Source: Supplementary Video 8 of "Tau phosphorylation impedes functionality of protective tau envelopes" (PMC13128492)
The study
The authors use purified proteins and living cells to test how phosphorylation of tau affects the way it binds and covers microtubules, and what this means for the microtubules.

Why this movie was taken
It is one of three photobleaching (FRAP) movies of IMCD-3 cells, comparing full-length GFP–tau, an N-terminally truncated GFP–tau (tau-∆N, residues 242–441) and GFP–tau with the kinase Cdk5 and its activator p25. This one shows tau-∆N. The greyscale signal is GFP–tau-∆N; the cells were also made to express mScarlet–tubulin, which is not described as part of this movie. Single panel, spinning-disk confocal, 37 °C. A small circular region (0.5 µm diameter according to the methods) of one cell is bleached at time 0; its position is not marked in the frames supplied. The printed clock runs from −9 s to 21 s over 60 frames, about 0.5 s apart. Scale bar 5 µm.

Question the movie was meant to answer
After bleaching, does the GFP–tau-∆N signal on microtubules in the bleached region return, and if so, how fast and how completely?

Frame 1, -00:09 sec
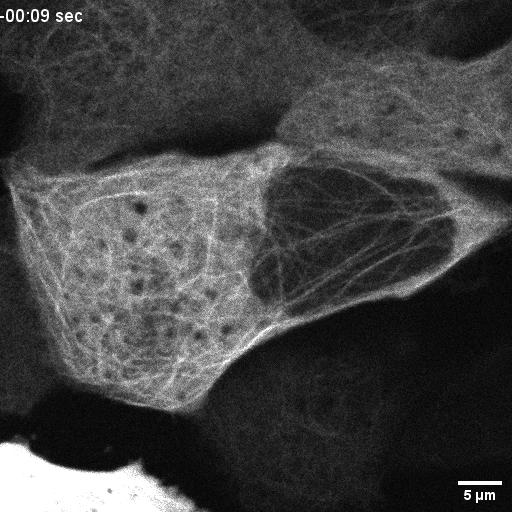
These kidney epithelial (IMCD-3) cells carry a microtubule network that a neuronal protein fragment, GFP–tau-∆N, can bind. Residues 242–441 keep tau's microtubule-binding repeats and C-terminal tail but lack the N-terminal projection and nearly all of the proline-rich region, which in other work strengthens lattice binding and helps tau form cohesive coats. Bound molecules normally exchange with a freely diffusing cytosolic pool. Bleaching a small spot will destroy GFP there without removing the protein, so returning signal must come from unbleached tau-∆N arriving, and its speed will reflect both diffusion and unbinding.

Before the bleach, the central cell holds both pools: tau-∆N decorates long, curved microtubules, some probably bundled along the cell margin, while a strong diffuse haze fills the cytoplasm between them. That haze suggests that much of the fragment is unbound, although high expression or out-of-focus microtubules could contribute. The large dark oval is probably the nucleus, from which the fragment is largely excluded; microtubules passing over or under it stand out because little free tau-∆N surrounds them. Small round dark spots are probably vesicles or other organelles that exclude the protein. Neighbouring cells express very different amounts, one enough to saturate the image, so binding-site occupancy may differ between cells.

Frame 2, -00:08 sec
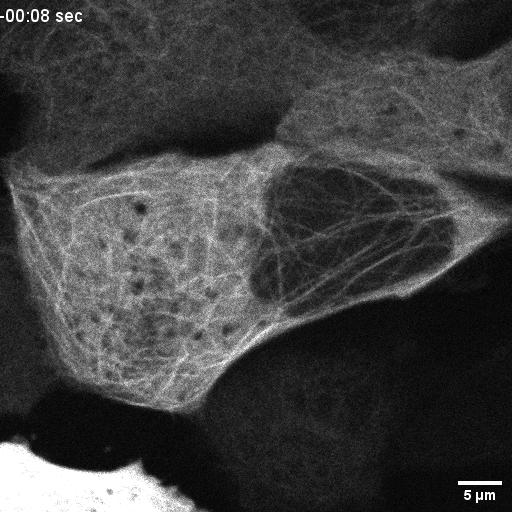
The tau-∆N distribution holds steady over this single half-second step before the bleach, as expected if binding to and release from microtubules are balanced. The same arched filament in the cytoplasm, the filaments crossing the nuclear region and the bundle along the cell margin stay decorated. Haze dims by about 5% in this cell and equally in a neighbour, so illumination probably changed, not the partition of tau-∆N. Small differences in how sharply individual filaments stand out are within frame-to-frame noise.

A stable pattern does not mean stable molecules: individual tau-∆N molecules could be swapping many times a second while the total on each filament stays constant, and only the bleach can reveal that. The microtubules themselves, and most of the dark, probably vesicular spots, barely move on this timescale, which helps later: prompt recovery on a filament already in place would point to protein exchange rather than a microtubule growing or sliding into the spot.

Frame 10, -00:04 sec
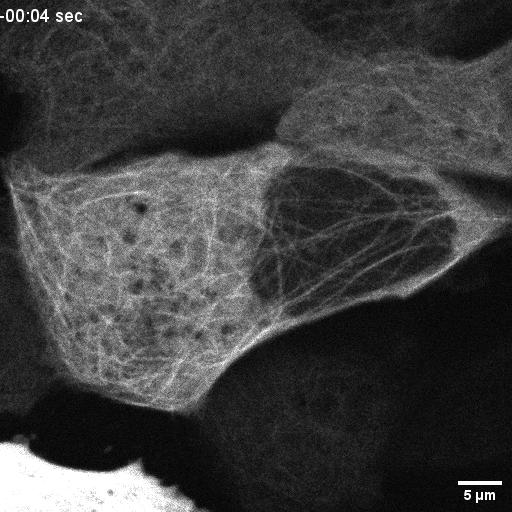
Tau-∆N keeps its steady pre-bleach partition between microtubules and cytosol for another four seconds or so. The arched filament, the margin bundles and the main filaments crossing the nuclear region stay decorated, while the haze dims by about 4%. An upper neighbouring cell with less tau-∆N dims by a similar 5%, so the cause is common to both cells, either illumination or slight bleaching from repeated imaging, and not a loss of tau-∆N from microtubules. Recovery should therefore be judged against unbleached cytoplasm.

The microtubules are not rigidly fixed, though. Some thinner filaments over or under the nucleus change slightly in path or prominence, while the strongest ones stay in register, and a few of the small dark spots, probably vesicles, also shift. Motor forces or cytoplasmic fluctuations could bend microtubules this way, but slight focus drift could also bring different ones into view. That qualifies my earlier remark that the network barely moves: within a 0.5 µm spot, filament displacement over several seconds could alter the signal without any tau-∆N exchange, so the first moments after bleaching will be the most informative.

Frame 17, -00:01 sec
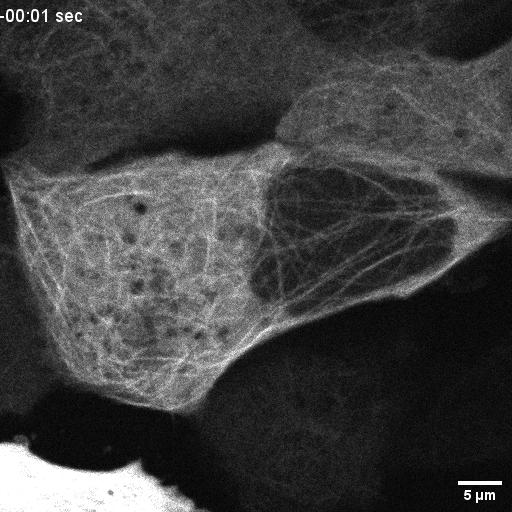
Tau-∆N stays partitioned between microtubules and cytosol up to the last second before the bleach, so the system enters the test near steady state. The arched filament and the margin bundles remain decorated, the cytosolic haze persists without obvious dimming, and no bleached spot is visible yet. Some filaments crossing the nuclear region again change path or prominence, and a long filament in the cytoplasm beside the nucleus stands out less. Bending or a small focus change could explain this as well as any loss of tau-∆N.

The large free pool matters for what follows. A fusion of roughly 50 kDa, diffusing at rates typical of cytosolic proteins, should cross a 0.5 µm spot within milliseconds to tens of milliseconds, far less than the half-second between frames. Free tau-∆N will therefore probably refill the spot before it can be imaged, and any lasting deficit would mostly report molecules still held on the microtubule.

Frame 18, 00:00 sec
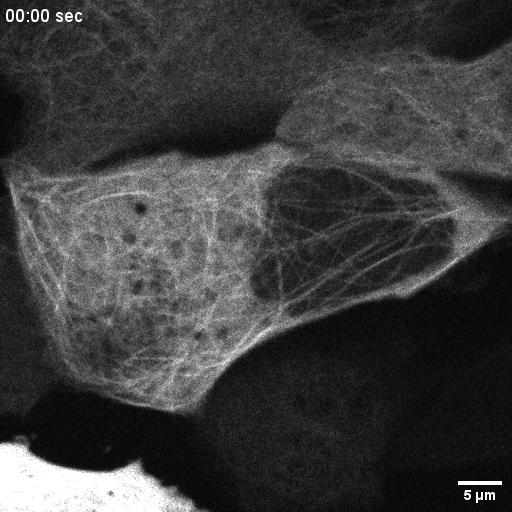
The bleach has hit the cytoplasm near the cell margin, on the side away from the nucleus, where GFP–tau-∆N has abruptly lost about two-thirds of its signal at the centre of a patch roughly 6 µm wide at half depth. Neighbouring cytoplasm and the filaments crossing the nuclear region keep their signal. Haze and filaments inside the patch lose nearly the same fraction, so both the free and the microtubule-bound pools have been depleted of fluorescent tau-∆N. The loss is far too local and sudden for ordinary release or repeated-imaging bleaching.

The patch is much wider than the stated 0.5 µm and fades gradually at its edges. In the companion full-length tau movie, where the protein spreads little, the bleach also removes signal across 4–5 µm but with a sharp edge. Light beyond the nominal target therefore probably makes most of the width here, while tau-∆N moving during the bleach softens the rim. This corrects my earlier expectation that free tau-∆N would refill the spot before imaging: a deficit this broad takes far longer to even out, and repeated microtubule binding would slow it further. Early recovery will therefore mix diffusion with unbinding.

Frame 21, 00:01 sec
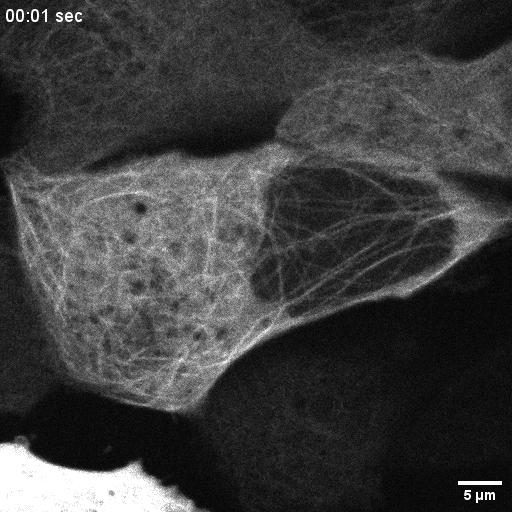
Unbleached tau-∆N is flooding back into the bleached cytoplasm, and just over half of the lost signal has returned in roughly 1.5 s, about half within the first second. The patch is still dimmer than its surroundings, by about a quarter. As it grows shallower it also widens, from about 6 to nearly 9 µm at half depth, because bleached molecules move outward as fluorescent ones enter.

Haze and filaments return together: filaments inside the patch regain signal in proportion to the cytosol, with no lag at half-second resolution. Bleached molecules must therefore be leaving the lattice and fluorescent ones binding within about a second or less. Because several filaments regain signal across several micrometres, microtubule growth or sliding is an unlikely explanation.

The widening suggests an effective diffusion of about 3 µm²/s, probably slower than a free protein of this size. That would fit diffusion interrupted by brief binding, though crowding could also contribute, and this rough estimate cannot give an unbinding rate.

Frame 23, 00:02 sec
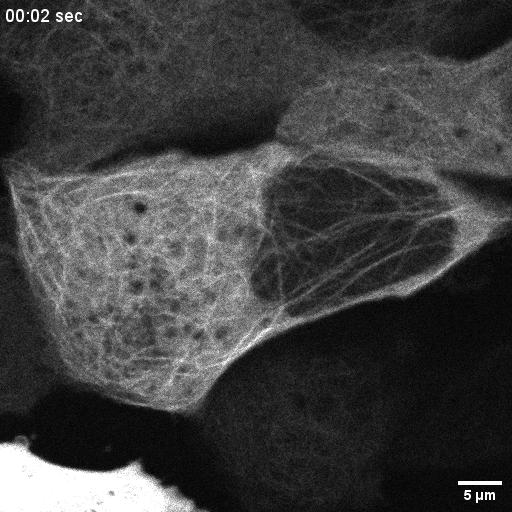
Tau-∆N keeps refilling the patch, but more slowly: over this second it rises from about three-quarters to four-fifths of its pre-bleach level relative to unbleached cytoplasm. Slowing is expected even from one mobile population, because a shallower, wider deficit drives less net flow, so it does not by itself reveal a second, tightly bound pool. Thin microtubules there remain decorated in proportion to the haze, so no large, stably bound fraction of bleached molecules is evident on the lattice.

A faint dim area a few micrometres wide also stands out, but it lies about 5 µm from the centre of the bleach, toward the nucleus, and the same area was already dim before the bleach. It is therefore mostly a standing feature of this cytoplasm, probably organelles that exclude tau-∆N, with a small added loss because bleached protein has spread into it. Dark, probably vesicular spots lie around it. Altered filaments over or under the nucleus suggest a slight focus change or network movement.

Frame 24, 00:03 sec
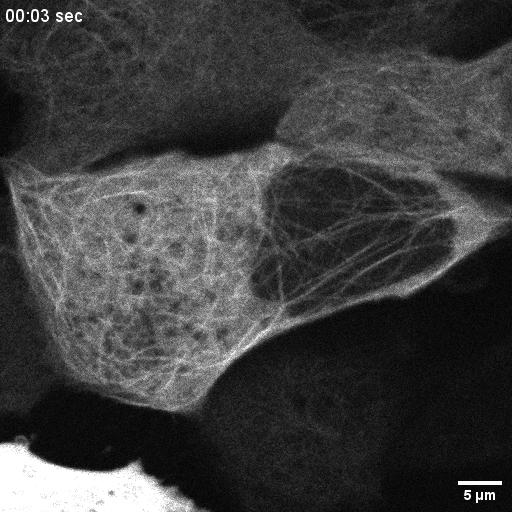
GFP–tau-∆N is still flowing into the formerly bleached cytoplasm, which now stands at about 85% of its pre-bleach level relative to unbleached cytoplasm. The gain in this step is small, and a slight dimming of the whole field hides it by eye, but it continues the slow rise seen since the first second. Exchange is therefore not yet at its new balance.

The small dim area persists with much the same uneven outline and the same darker spot at its edge, as it had before the bleach. That favours a cluster of organelles excluding tau-∆N over slowly released molecules.

A slanting filament is clear near the lower margin, just below the dim area. It was already decorated before the bleach, so this is recovery of tau-∆N on an existing microtubule, perhaps with some bending, and not a new one.

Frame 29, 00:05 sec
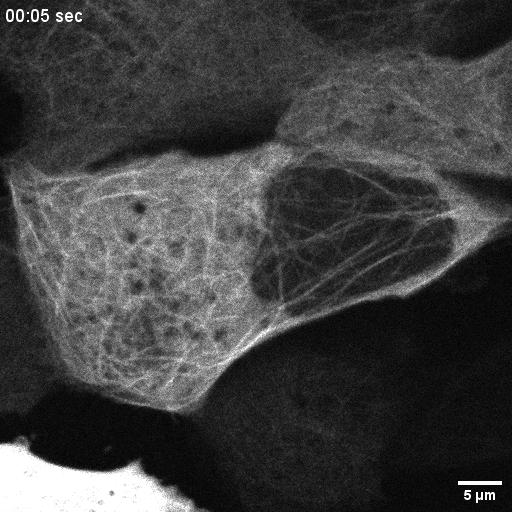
GFP–tau-∆N continues a slow net recovery over these two seconds or so, with the formerly bleached cytoplasm rising from about 85% to nearly 90% of its pre-bleach level. The change is too gradual to see between two frames. Haze and decorated microtubules still rise together, as expected if bound molecules keep pace with a cytosolic pool that is evening out across the cell.

The small dim area persists, and its wedge-like outline is if anything crisper, bordered by decorated filaments. Freely moving bleached protein should have blurred such an outline, and a slowly released bound remnant should leave the filaments dim and not the space between them. This strengthens the case for an organelle, or a group of them, excluding tau-∆N.

A curved filament several micrometres long lies in the cytoplasm just beside the nucleus. It was already there before the bleach, and its prominence varies from frame to frame, while some fine filaments over or under the nucleus fade. Bending, focus or noise explains this better than a microtubule growing or tau-∆N newly binding.

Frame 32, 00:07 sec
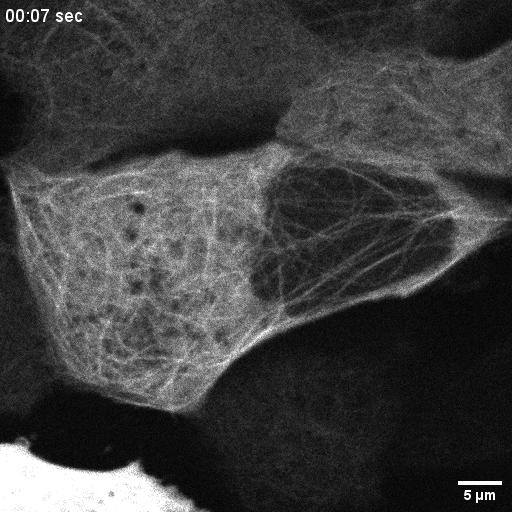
GFP–tau-∆N is still edging toward its plateau: the formerly bleached cytoplasm gains roughly another 3% over these two seconds or so and is now a little over 90% of its pre-bleach level. Bleached and unbleached molecules are becoming well mixed across the cell, so the remaining net flow is small although individual molecules are probably still binding and leaving quickly.

The wedge-shaped dim area stays in place with similar contrast. A decorated filament now stands out along its flank, slanting away from its apex, so tau-∆N can clearly bind right beside it. That again fits an organelle excluding the protein better than a bleached remnant.

The network remains restless: some fine filaments over or under the nucleus become clearer, while the curved filament and the nearly straight one beside the nucleus show no change beyond their usual flicker. Changes this fast in an unbleached region suggest microtubules bending or passing through the focal plane, not changes in tau-∆N binding.

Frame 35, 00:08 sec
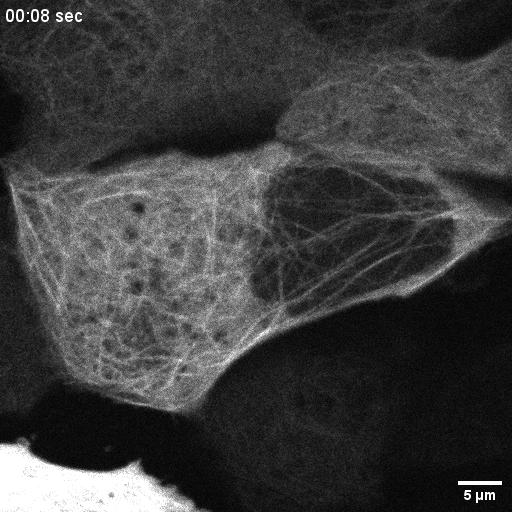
GFP–tau-∆N is reaching its plateau over this second or so: the formerly bleached cytoplasm gains its last one or two per cent and settles near 94% of its pre-bleach level relative to unbleached cytoplasm. The wedge-shaped dim area keeps its outline, still favouring an organelle over a bleached remnant. It is less dark than the nucleus, so if it is an organelle, tau-∆N probably also lies above, below or between its parts.

Microtubules near the lower margin, including the slanting one, stand out slightly more sharply, and perhaps those along the left margin. Filaments over the nucleus and in the neighbouring cell do not sharpen with them, so this is unlikely to be one focus shift across the field. Local bending into the focal plane is likelier than a sudden rise in tau-∆N binding, because the strongest arched filament changes little. At the cytoplasmic end of the nucleus, fine filaments now form a more evident criss-cross, while the thick ones keep their paths. Thin microtubules there probably bent or entered focus; new growth across several micrometres would take longer.

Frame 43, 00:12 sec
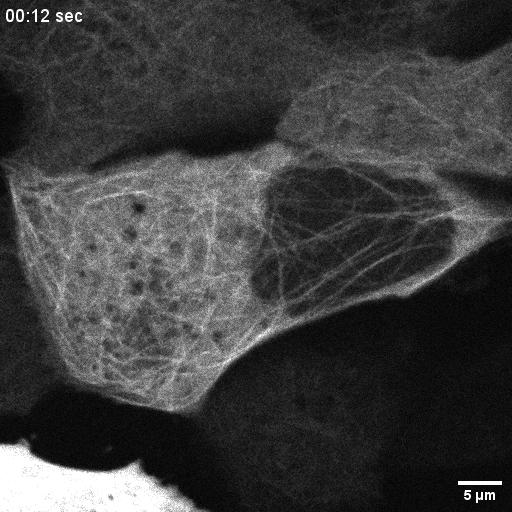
GFP–tau-∆N remains at its plateau about 12 s after the bleach: haze and decorated filaments in the formerly bleached cytoplasm show no clear net gain over these four seconds. Without intensity measurements, this supports recovery that is largely complete by eye, not an exact mobile fraction.

The wedge-shaped dim area has lost its crisp outline and now looks like a softer patch among small dark spots. Late release of bleached tau-∆N could soften it, but small spots also become more distinct well outside the wedge, which points to a slight focus shift or organelle movement. A group of tau-excluding organelles therefore fits better than one organelle with a fixed shape.

The slanting microtubule near the lower margin is fainter and fine filaments over or under the nucleus are rearranged, while the strongest arched filament keeps its path and decoration. Thin microtubules are probably bending or leaving focus, rather than the whole network losing tau-∆N.

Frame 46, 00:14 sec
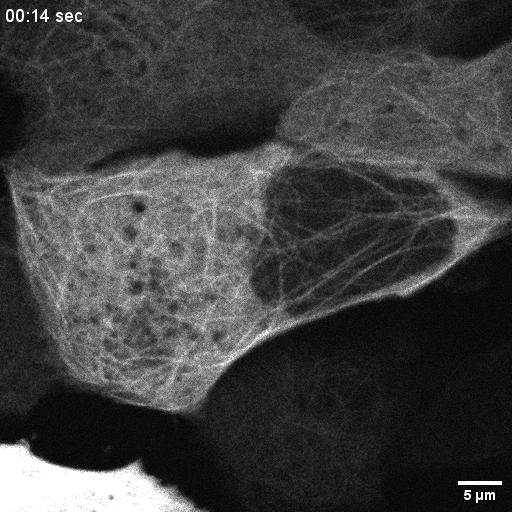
GFP–tau-∆N remains at its plateau: over about 1.5 s the formerly bleached cytoplasm gains no clear signal, and the filaments and haze there still match their surroundings. Net recovery is therefore over by eye, although individual molecules are probably still binding and leaving.

The dim patch stays in place, but its wedge-like outline briefly sharpens and softens again within this interval. Released bleached protein would disperse and could not regather into the same shape, so the softening in my last note is poor evidence for late release. Small tau-excluding organelles, seen through slight focus changes and noise, remain the better explanation.

The larger dark, probably vesicular spots and the strongest arched microtubule keep their positions, whereas a thin filament running from the cytoplasm toward the nuclear edge becomes clearer. It probably bent or came into focus, since growth over several micrometres, or tau-∆N binding to one filament alone, is less likely in this time.

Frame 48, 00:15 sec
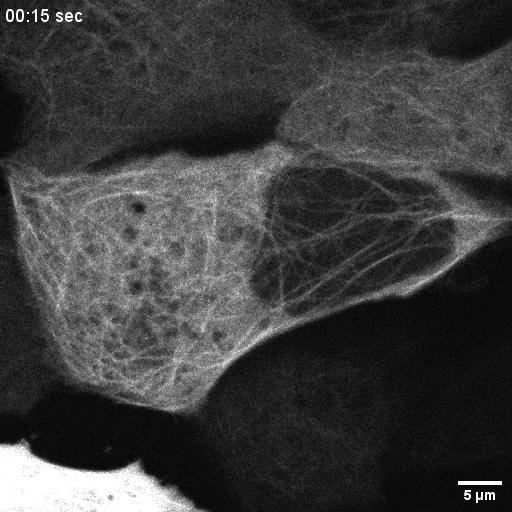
GFP–tau-∆N stays at its recovery plateau, with no new gain or loss confined to the formerly bleached cytoplasm. Haze and the margin bundle dim by about 5%, but unbleached cytoplasm and a neighbouring cell dim by the same proportion. A brief change in illumination explains that better than tau-∆N release at the former bleach site. The dim patch keeps its place and its wedge-like narrowing returns, again favouring organelles that exclude the protein.

Between that patch and the nucleus, a slanting microtubule segment a few micrometres long stands out a little more after a fainter moment midway. The same segment has been decorated since before the bleach, so it neither grew nor arrived here; it probably bent slightly or shifted in focus. A roughly horizontal filament nearby fades. Local tau-∆N binding can't be excluded, but the main arched microtubule keeps its path and decoration, so there is no sign of a network-wide change in binding.

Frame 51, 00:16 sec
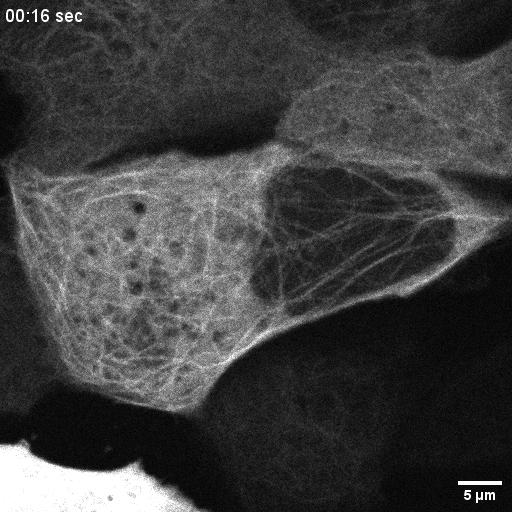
GFP–tau-∆N remains at its plateau, with no net gain confined to the formerly bleached cytoplasm over this interval of about 1.5 s. The dim patch stays in place but looks more mottled, with small dark spots around it, as expected if several organelles there exclude the protein. Haze and margin bundles no longer look dimmer and are, if anything, slightly brighter across the cell. That makes a focus or illumination change likelier than photobleaching or tau-∆N release for the dimming in my last note, because bleached GFP would not recover cell-wide.

The slanting microtubule segment between the patch and the nucleus stays in place throughout, so it is a real filament rather than frame-to-frame noise. Microtubules along the lower margin become more distinct while some fine ones over or under the nucleus fade. This opposite behaviour suggests slight bending or a shift of focal plane, not a general change in tau-∆N binding.

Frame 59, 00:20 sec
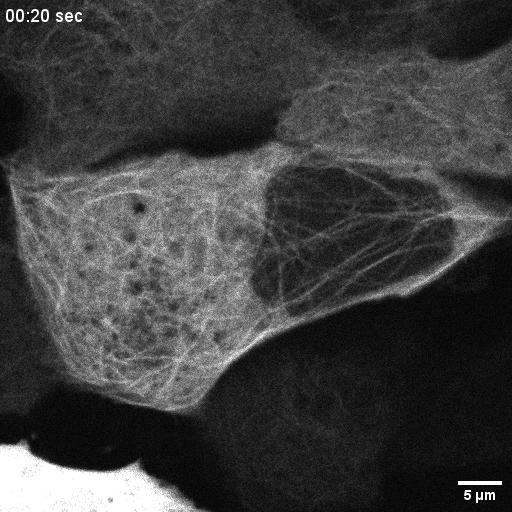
GFP–tau-∆N ends the movie on the plateau it reached about 8 s after the bleach: over these four seconds, haze and decorated filaments in the formerly bleached cytoplasm show no net change of their own. The dim patch also stays, still mottled with small dark spots, which fits organelles that exclude the protein. It is now as bright relative to the surrounding haze as it was before the bleach, so it does not mark bleached tau-∆N left behind.

The slanting microtubule segment between patch and nucleus flickers in contrast without lasting loss, and fine filaments at the cytoplasmic end of the nucleus rearrange, while the strongest arched microtubule stays decorated. Bending or focus probably explains this better than selective loss of tau-∆N.

Overall, about half of the lost signal returns in the first second and about nine-tenths by 8 s, consistent with brief, weak lattice binding. A shortfall of about 5% of the original signal remains where the bleach was deepest; a small slow fraction or local rearrangement of filaments and organelles could cause it. Whether the missing N-terminal region causes the fast exchange needs the full-length comparison.

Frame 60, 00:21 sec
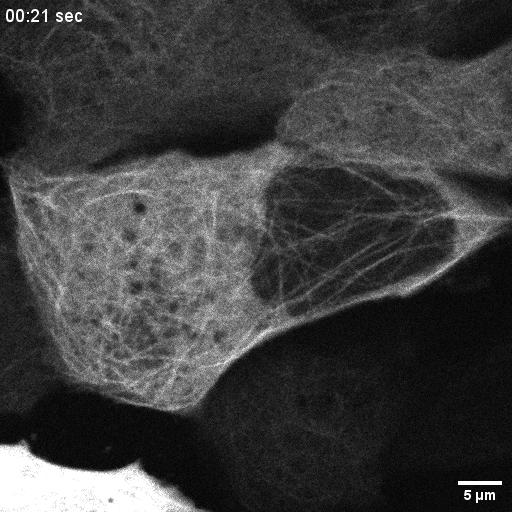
GFP–tau-∆N is still on its plateau in this last second: haze and decorated filaments in the formerly bleached cytoplasm show no net gain or loss of their own. The dim patch stays in place among its dark spots, so about 20 s of exchange has not erased it, again fitting organelles that exclude the protein.

The arched microtubule, those along the left margin and a nearly straight one beside the nucleus stand out slightly more, while some thick strands over or under the nucleus look fainter and fine ones there cross differently. These mixed changes lie mostly far from the bleach, so bending or a small focus shift is likelier than altered tau-∆N binding.

One refinement to my overall view: because the bleached patch was micrometres wide, diffusion probably set much of the recovery, both its half-time of about one second and its slower tail to 8 s. Individual molecules may therefore stay bound for much less time; full-length tau has a reported dwell time of about 40 ms on microtubules in PC12 cells (PMC10863257).

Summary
GFP–tau-∆N exists in two exchanging pools, one bound along microtubules and the other probably free in the cytosol, where it gives a strong haze. From −9 to −1 s this partition held steady: arched filaments, margin bundles and strands over or under the nucleus stayed decorated, while the probable nucleus largely excluded the fragment. At 0 s the bleach dimmed haze and filaments equally near the margin away from the nucleus, removing about two-thirds of the signal at the centre of a patch about 6 µm wide. Light beyond the 0.5 µm target probably set most of that width. Unbleached tau-∆N replaced about half of the loss within a second, while the deficit widened to nearly 9 µm as bleached molecules moved outward. Filaments regained decoration in step with the cytosol. Recovery then slowed, reaching about 85% of the original level by 3 s and a plateau near 95% by about 8 s, which lasted to 21 s. The strongest microtubules kept their paths, while finer ones appeared, faded or shifted, probably by bending or crossing the focal plane. Brief lattice binding with effective diffusion of about 3 µm²/s fits this; the slow tail needs no separate, tightly bound pool.

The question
Yes, the signal returns quickly and almost completely. About half of the lost signal is back by 1 s, and about nine-tenths by 8 s, with no further clear gain. A shortfall of about 5% of the original signal remains where the bleach was deepest, so a small slow fraction can't be excluded. The mottled dim patch is not that fraction: it lies about 5 µm from the bleach centre and is equally dark relative to the haze before the bleach and at the end. Half-second sampling, a broad bleach and shifting filaments prevent a separate unbinding rate. In the companion full-length tau movie, the bleached centre regains much less, from about 15% to 30% of its original signal at 1.5 s and 60% at 21 s, while the tau–Cdk5 cell recovers almost as fast as this one. This supports faster exchange after truncation, but it is one cell each, and the full-length cell also has much less haze.

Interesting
First, the mottled dim patch appears before the bleach and persists to 21 s. It may be a cluster of organelles, such as lysosomes or other vesicles, that excludes tau-∆N. I'm fairly confident about exclusion but not identity; organelle dyes would test it.

Second, fine filaments over or under the nucleus rearrange within seconds while thick strands stay in place. Thick strands may be bundles, stiffer or better anchored than single microtubules. My confidence is low, because focus shifts could mimic this. Fast z-stacks of the mScarlet–tubulin channel, with motors inhibited, would help.

Third, filaments remain visible in a much dimmer neighbour as well as in the bleached cell. If the bound-to-free ratio falls with expression, binding sites are filling up, and recovery could then depend on expression level. This is only a guess; measuring filament-to-haze ratios and FRAP across many cells, normalised to tubulin, would test it.

